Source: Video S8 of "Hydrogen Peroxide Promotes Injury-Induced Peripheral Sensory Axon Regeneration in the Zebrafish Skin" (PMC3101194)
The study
The authors injure the tail fin or skin of living, anaesthetised zebrafish larvae, film the skin endings of touch-sensing neurons, and test whether hydrogen peroxide (H2O2) influences how these axons behave.

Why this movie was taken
It is one condition in a set testing the role of H2O2 after fin amputation. The larva was injected with a morpholino against duox1, the main H2O2-generating enzyme in the larval fin; the distal part of the fin was cut off, and 1.5 mM H2O2 was added to the medium. White shows GFP in the peripheral axon of a Rohon-Beard (RB) sensory neuron in the caudal fin. Red lines are drawn by the authors and trace axon tip paths. Single panel, opening with a title card. Frames are projections of confocal stacks; the methods give one stack every 30 min for 12 h, from 78 to 90 h post-fertilization. The file has few distinct frames, so the time of each is uncertain. No clock or scale bar is visible in the frames supplied.

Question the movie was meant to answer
How do sensory axon branches behave after fin amputation when duox1 is knocked down and H2O2 is supplied from outside?

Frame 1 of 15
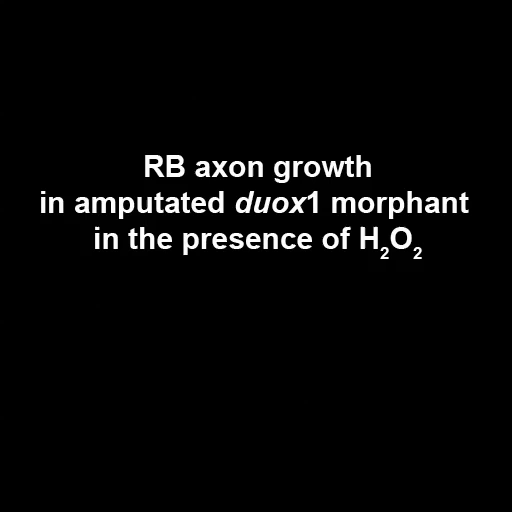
The system is the touch-sensing innervation of larval fin skin. A Rohon-Beard neuron keeps its cell body in the dorsal spinal cord and sends a peripheral axon into the skin, where its free endings branch between the two layers of the larval epidermis, the outer periderm and the basal keratinocytes. In other work, these arbors spread during the first days of life, limited by repulsion between branches, and are growing much less by about three days, the age filmed here.

Amputation cuts some endings and wounds the keratinocytes around them. Wounded fin epithelium normally makes H2O2 through Duox1, a calcium-activated NADPH oxidase, in a gradient highest at the cut edge that is known to help recruit leukocytes. The morpholino should remove most of that source, while the bath supplies H2O2 broadly, probably without the wound-centred gradient. The test is therefore whether the molecule itself can influence axon branches when the skin's own production is reduced. This condition alone cannot separate an effect on the axon from one relayed by keratinocytes.

The state of the neuron is still unknown: this frame is a title card naming the condition, with no axon visible. Its word "growth" is the authors' label, not yet evidence.

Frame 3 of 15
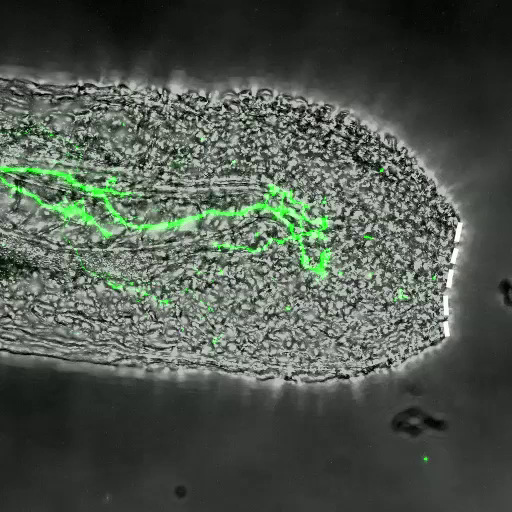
The neuron has laid out its endings in the remaining fin skin, and this single view gives a baseline, not yet any growth. GFP shows a thick peripheral branch running distally from the tail and splitting into short, crooked twigs; one turns back toward the body. A second main branch ends further forward in short, blunt twigs, and fainter beaded threads lie ventral to it. Such winding paths fit endings threading between keratinocytes.

The labelled twigs stop short of the amputation plane, which the authors mark with a dashed line, by nearly half the fin's depth. Branches probably need not be cut to take part in this test: the question is whether endings set back from the wound respond to the added H2O2. Whether this neuron also lost distal branches cannot be told here. Scattered specks nearer the cut could be fragments of severed axon, but one bright speck lies outside the fish, so some are probably not axon. Growth or retraction must be judged from how these tips move next.

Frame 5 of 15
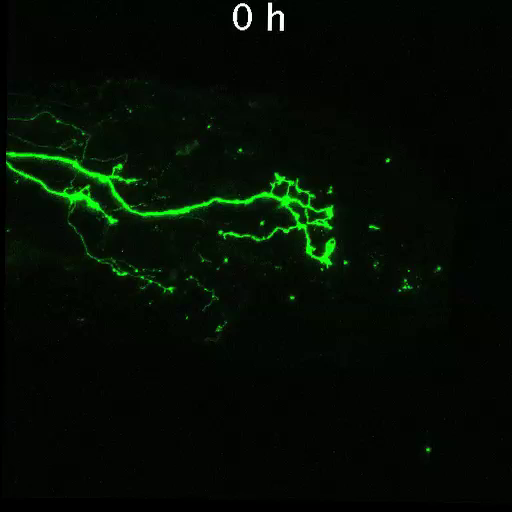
The neuron has not measurably changed its arbor: this is the 0 h starting point, and the main branches, the crooked distal twigs and the branch turned back toward the body match the previous view. Without the overlying tissue image, finer processes can be seen more clearly, so their sharper appearance is not growth.

A thin, beaded process meets the second main branch and runs on into the ventral fin. A similar thread spans the gap between the two main branches in line with it, so the process may cross the thick branch rather than arise from it, and could belong to another neuron. Beads need not mean damage: Rohon-Beard axons are normally varicose, though they bead more strongly just before degenerating (PMC12114523). Some thin pieces further out look disconnected; they could be fragments of severed axon, or branches whose linking stretches hold too little GFP to detect.

Several twigs end in small knobs, but a knob at one time point cannot tell an advancing tip from a stalled or retracting one. Any response to the bath H2O2 must appear as movement from here, and this frame shows none yet.

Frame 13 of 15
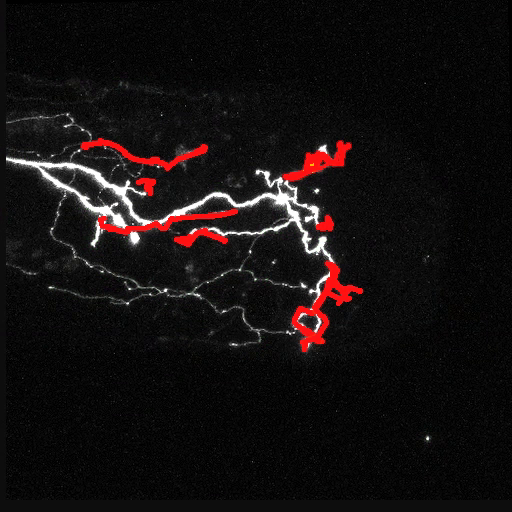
The neuron grows new distal length steadily through the labelled 10 h. Its ventral limb lengthens at every time point to about three times its 0 h length, gaining over a third of the fin's depth and nearing the ventral margin. It advances by forking: a side spur is out by 4 h and partly withdrawn by 10 h, and by 6 h the tip splits into two arms that nearly close a ring at 7 h before one grows on. A dorsal twig extends distally, mostly after 3 h. The turned-back branch gains about a third by 7 h, then slips back, while short twigs facing the cut shrink. Such mixed directions suit bath H2O2 acting permissively without a gradient, though one neuron cannot show this.

The nearer beaded pieces join up by 1 h and the outermost fades; the fine processes then extend, ending beside the ventral limb. They shift independently of the thick branch they meet, so they cross it and probably belong to another neuron or the fin's opposite skin sheet. The main branch buckles from about 4 h: its forks draw about 8% closer while its length barely changes, so it was probably pushed rather than lengthened. Specks near the cut halve by 1 h and are essentially gone by 9 h while one outside the fish stays bright, suggesting debris clearance, not bleaching. This movie alone cannot credit H2O2.

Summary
A Rohon-Beard neuron senses touch through bare axon endings spread among the fin's epidermal cells. Wounded larval fin skin normally makes H2O2 through Duox1; here the morpholino should reduce that supply while the bath replaces it, probably without a wound-centred gradient. At the labelled 0 h (about 78 hpf by the methods), the neuron has two main branches, crooked distal twigs set well back from the cut and one branch turned toward the body. Clocked views to 10 h show sustained growth: the ventral limb roughly triples in length by forking and pruning, and a dorsal twig extends distally. The turned-back branch gains about a third by 7 h, then slips back, and short twigs facing the cut shrink. Finer beaded processes, probably not part of this thick arbor, extend too; two of the authors' longest tracks follow such fine processes further forward. The traced summary frame is unlabelled but matches 10 h best. Paths point in several directions and some double back, suggesting exploration rather than homing to the cut.

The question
Branches in this duox1 morphant, given H2O2 after amputation, are motile and grow over hours, without consistent direction toward the wound. Frames 5 to 12 (0 to 10 h) show this; frame 3 places the arbor relative to the cut. In the companion recording of an amputated morphant without H2O2 (Video S7), the arbor keeps its pattern with almost no new branch length over a similar period, as does an uninjured fin (Video S1). The contrast fits H2O2 restoring growth, and 3 mM H2O2 is reported to promote sensory axon regeneration in larval skin (PMC4742856). It remains one neuron per condition, with different arbor sizes and positions, so the movie only partly answers the question; an uninjured morphant in H2O2 and more animals are needed. Residual Duox1 and other injury signals remain possible contributors. A direct effect on the axon cannot be separated from one relayed by keratinocytes.

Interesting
1. The ventral tip splits by 6 h and its two arms curl into a near-complete ring at 7 h before one grows on toward the margin. The sequence is clear in the untraced frames; its cause is not. The arms may follow borders of the same keratinocytes. Test: film the axon with a keratinocyte membrane marker, then ablate the enclosed cells.

2. Fine beaded processes slide relative to the thick branch they appear to meet, so they are crossing it, perhaps in the opposite skin sheet. Their tips stop beside the ventral limb at 10 h, which would suggest contact repulsion only if they share its layer. High confidence in the crossing, low in the layer. Test: examine the stacks in depth, label neurons in different colours and remove one.

3. The main branch buckles from about 4 h: its forks draw about 8% closer while the axon between them does not lengthen. This weakens growth between anchored points and favours surrounding tissue shortening or shifting. However, the fine processes do not move with it, so any shift is not uniform; posture or projection could contribute. Test: track keratinocyte nuclei beside the axon in three dimensions.

